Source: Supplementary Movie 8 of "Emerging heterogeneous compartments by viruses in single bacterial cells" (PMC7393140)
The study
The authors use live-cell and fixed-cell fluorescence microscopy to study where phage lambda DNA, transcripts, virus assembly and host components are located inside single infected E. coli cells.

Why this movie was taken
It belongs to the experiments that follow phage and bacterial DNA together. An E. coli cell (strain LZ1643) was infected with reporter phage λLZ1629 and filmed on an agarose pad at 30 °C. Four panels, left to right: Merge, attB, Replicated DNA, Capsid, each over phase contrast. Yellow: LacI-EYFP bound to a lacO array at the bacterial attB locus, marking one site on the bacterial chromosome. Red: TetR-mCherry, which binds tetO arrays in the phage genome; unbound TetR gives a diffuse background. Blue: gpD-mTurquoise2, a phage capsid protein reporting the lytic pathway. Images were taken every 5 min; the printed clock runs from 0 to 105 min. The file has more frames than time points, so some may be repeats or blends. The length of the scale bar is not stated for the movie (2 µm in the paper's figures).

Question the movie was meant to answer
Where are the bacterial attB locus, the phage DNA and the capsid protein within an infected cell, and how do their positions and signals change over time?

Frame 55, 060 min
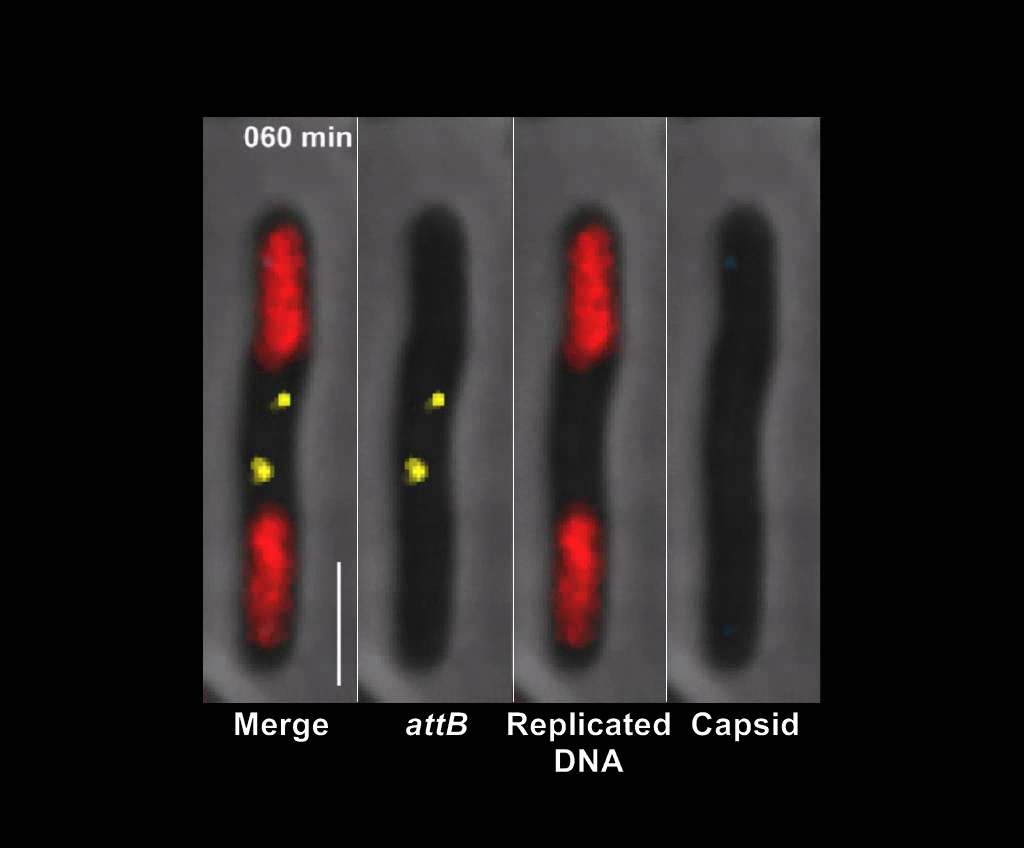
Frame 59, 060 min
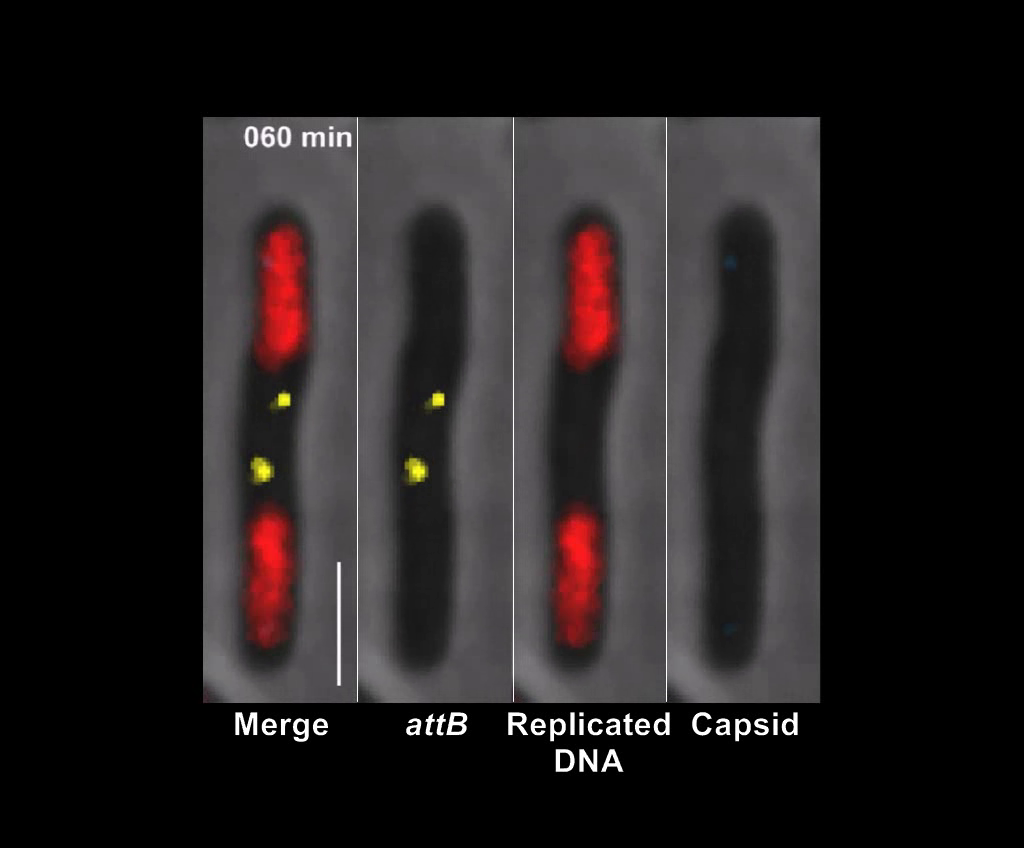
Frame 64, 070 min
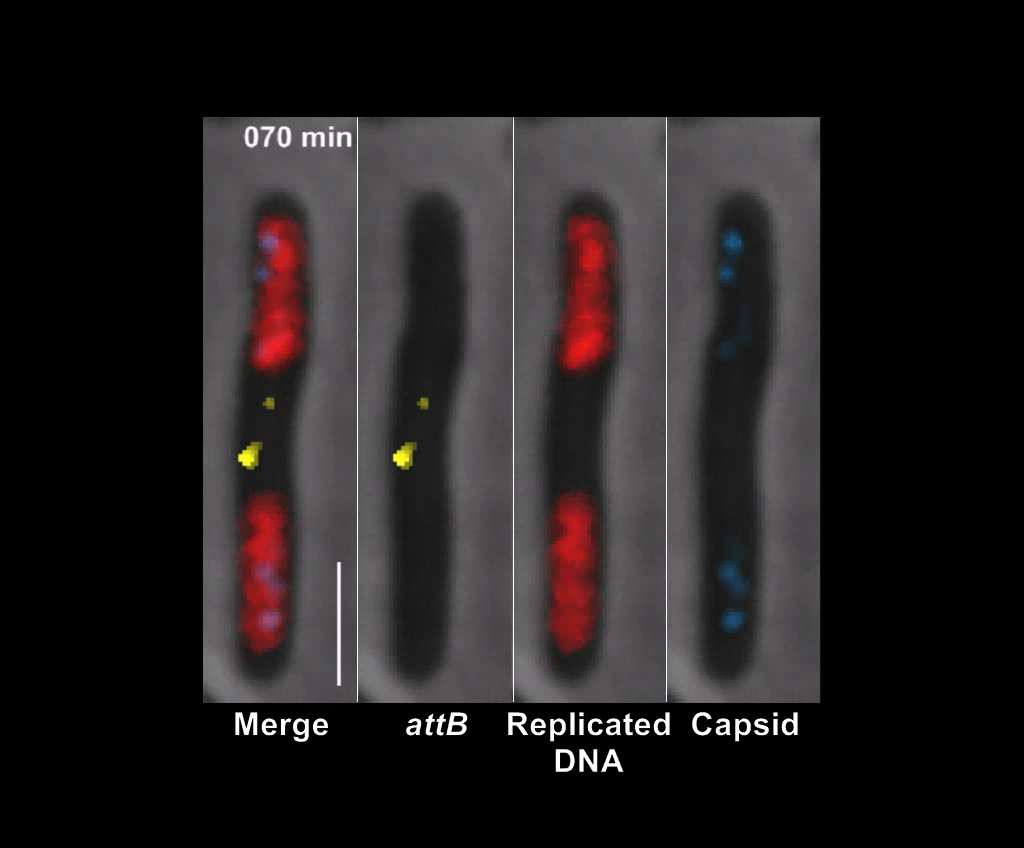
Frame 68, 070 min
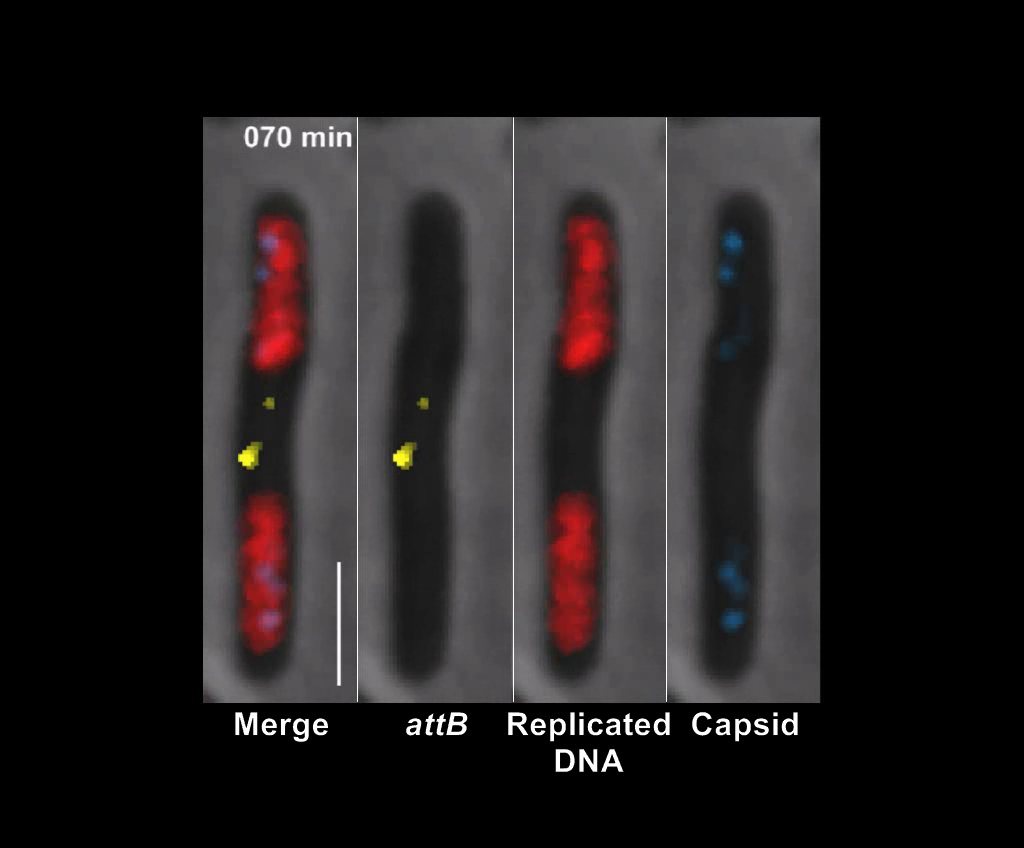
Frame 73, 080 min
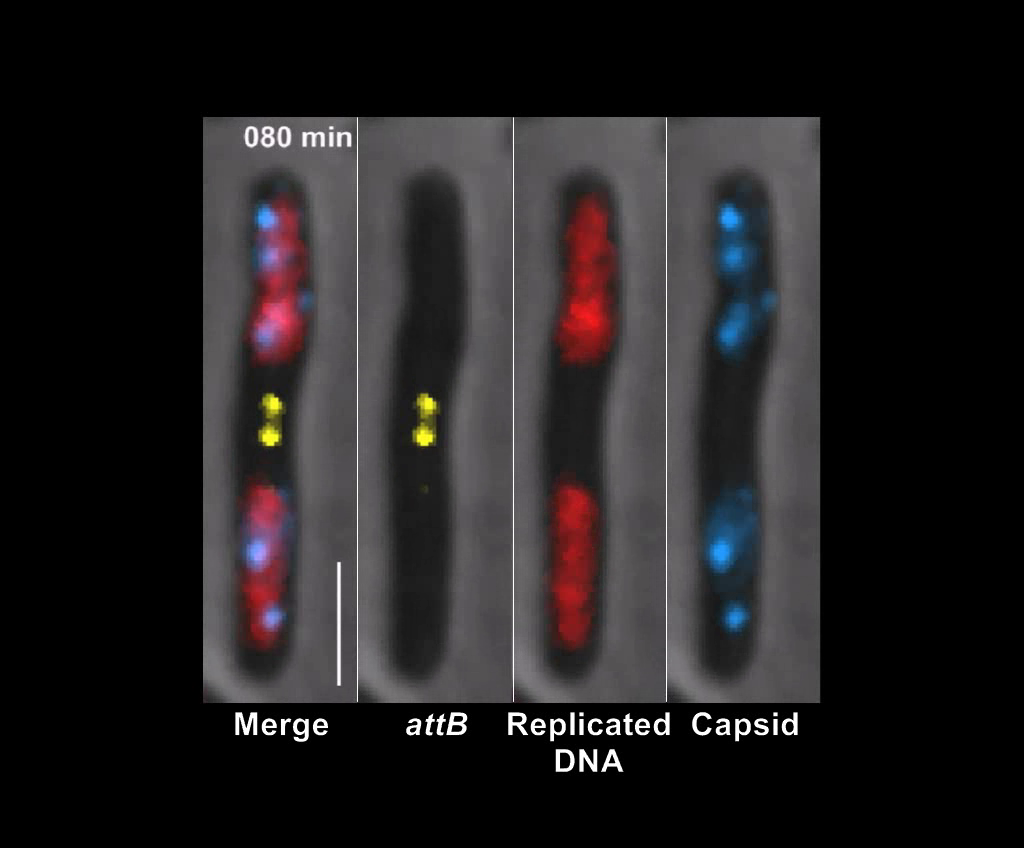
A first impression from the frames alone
The two founding capsid foci appear together, at matching distances from the two poles, and seem to stay there for about 35 min. Seen: the first gpD spot in each compartment (60 min) lies at a similar distance from its own pole, roughly 0.4 of the scale bar. A focus is found at nearly that distance at each later time up to 95 min while the cell grows by about an eighth. Later foci closer to mid-cell overtake the founding ones in size. Single heads free in the cytoplasm would be expected to wander. Inference: these may be lasting assembly sites or gpD bodies held by phage DNA, the envelope or a host polar structure. The growth is too small to tell a fixed polar distance from simple scaling with length, and identity between 5 min images is assumed.

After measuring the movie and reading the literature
Phage capsid spots stay put, without polar rule
In one infected bacterium the first two spots of phage capsid protein appear in the same five-minute image and move little for 35 minutes, but they do not keep matching distances from the cell ends; capsid spots elsewhere in this cell and in a second cell are about as slow, while a third cell shows this only weakly.

First, what failed or could not be done. Matching pole distances do not last in this cell and are not seen in two others. Movie 6 supports slow spots only weakly. What holds the spots cannot be tested in images 5 min apart.

When lambda grows lytically its DNA fills compartments in the host, and gpD marks new heads. Here two compartments occupy the two ends of one cell. The first reader saw one gpD spot appear in each, at matching distances from the poles, and remain for 35 min.

The spots are real. None is detectable at 55 min; at 60 min there are exactly two, one per compartment, and both then brighten. Shared onset means within 5 min, above a fixed display cut-off.

The top spot moves from 0.89 to 0.67 µm from its pole and the bottom from 0.68 to 0.99 µm (assuming a 2 µm bar). Neither fixed distance nor scaling with length describes both, and a single match as loose as the first would arise about one time in five by chance.

Persistence is better supported. Each founding spot shifts about 0.1 µm per 5 min, against 0.4-0.5 µm when positions are redrawn in its compartment and linked to the nearest spot. Across all detected spots the median link is 0.07 µm here (43 links), 0.06 µm in Movie 7 (37 links) and 0.14 µm in Movie 6 (44 links), against 0.32, 0.24 and 0.21 µm for random positions. Slow motion is therefore clear in 2 of 3 cells. It is not peculiar to founding spots: inner spots here are as slow, and in Movie 7 the first spot lies near mid-cell.

The simplest account, about 65% likely, is heads trapped or being packaged in crowded phage DNA, mirrored because the cell has two similar compartments on one clock. This is inference. A still spot beyond the DNA region in Movie 7 speaks against DNA trapping as the whole explanation. Assembly sites, edge storage and aggregates remain possible.

The source paper shows this cell and its capsid kymograph, with the outer bands visible, and counts 85-92% of gpD foci inside phage DNA clusters in this strain. Supplementary Figs 9-11 do not measure focus motion. The group's 2017 paper already speculated that the foci are assembly centres; immobile capsid-related foci are described for phage SPP1.

What is left is a modest displacement estimate. The polar rule should be dropped; fast tracking and photobleaching would settle what the spots are.

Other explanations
1) Lasting assembly sites with local recruitment (about 15%). For: foci brighten in place; the group's 2017 paper speculates that foci are assembly centres. Against: capture or clustering of finished heads also brightens foci; no exchange data.
2) Finished heads stored at the compartment edge, as in SPP1 (about 10%). For: edge position at some times, immobile SPP1 foci, still pole-end focus in Movie 7. Against: inner foci lie inside the DNA compartment.
3) Polar or envelope anchor (about 4%). For: the pole-end focus in Movie 7. Against: founding distances drift in opposite directions; founding foci lie about 0.02-0.23 µm from the axis in projection, which cannot exclude the upper or lower envelope; no founding-focus polar rule in 2 of 2 other cells.
4) gpD-fusion aggregates (about 6%). For: large bright foci, and E. coli aggregates are confined in nucleoid-free polar space. Against: foci prefer phage DNA, and gpD is said to join heads as DNA is packaged. Untested here.
5) Fast turnover with false linking: redrawing is rejected for the founding foci (p about 0.004 or less). Rapid motion inside a cage of 0.1-0.2 µm is not excluded, and Movie 6 is close to this rival.
6) Fixed pattern or blended frames: rejected. Simultaneous onset does depend on display cut-off and 5-min sampling.

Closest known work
Nearest: PMC5303824 (opened, passages; same group's 2017 lambda paper): lytic gpD reporters form foci; 'we speculate that the foci are centers of phage assembly'. Same idea. Differs: no position or motion measurement in the passages read.
PMC7393140 (opened; source): same cell; kymograph shows the bands. Differs: motion and pole distance not described in the passages read.
PMC13212656 (opened, passages; SPP1, B. subtilis, 2026): portal-protein puncta become immobile larger clusters at the edge of the viral DNA compartment. Same: immobile capsid-related foci. Differs: other phage and host, seconds-scale imaging.
PMC3636022 (opened, passages): E. coli protein aggregates diffuse passively and are confined in polar nucleoid-free space. Differs: no phage.
Left as new: only a displacement estimate for lambda gpD foci over tens of minutes, clear in 2 of 3 cells.
Search results only, not opened: PMC9374337, PMC5300877.

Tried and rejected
First capsid-panel crop was wrong and was replaced after measuring panel borders. Fixed polar distance and simple length scaling: neither fits both foci. A check used top-compartment limits for the bottom focus; redone with its own limits in a check. Hand-picked tracks in Movies 6 and 7 made Movie 6 look slower than the test on all foci, so the claim was narrowed. Movies 3 and 4: the crop clips cells and diffuse gpD gives many weak peaks; numbers not used. The earlier SPP1 compartment paper was searched for and not found.

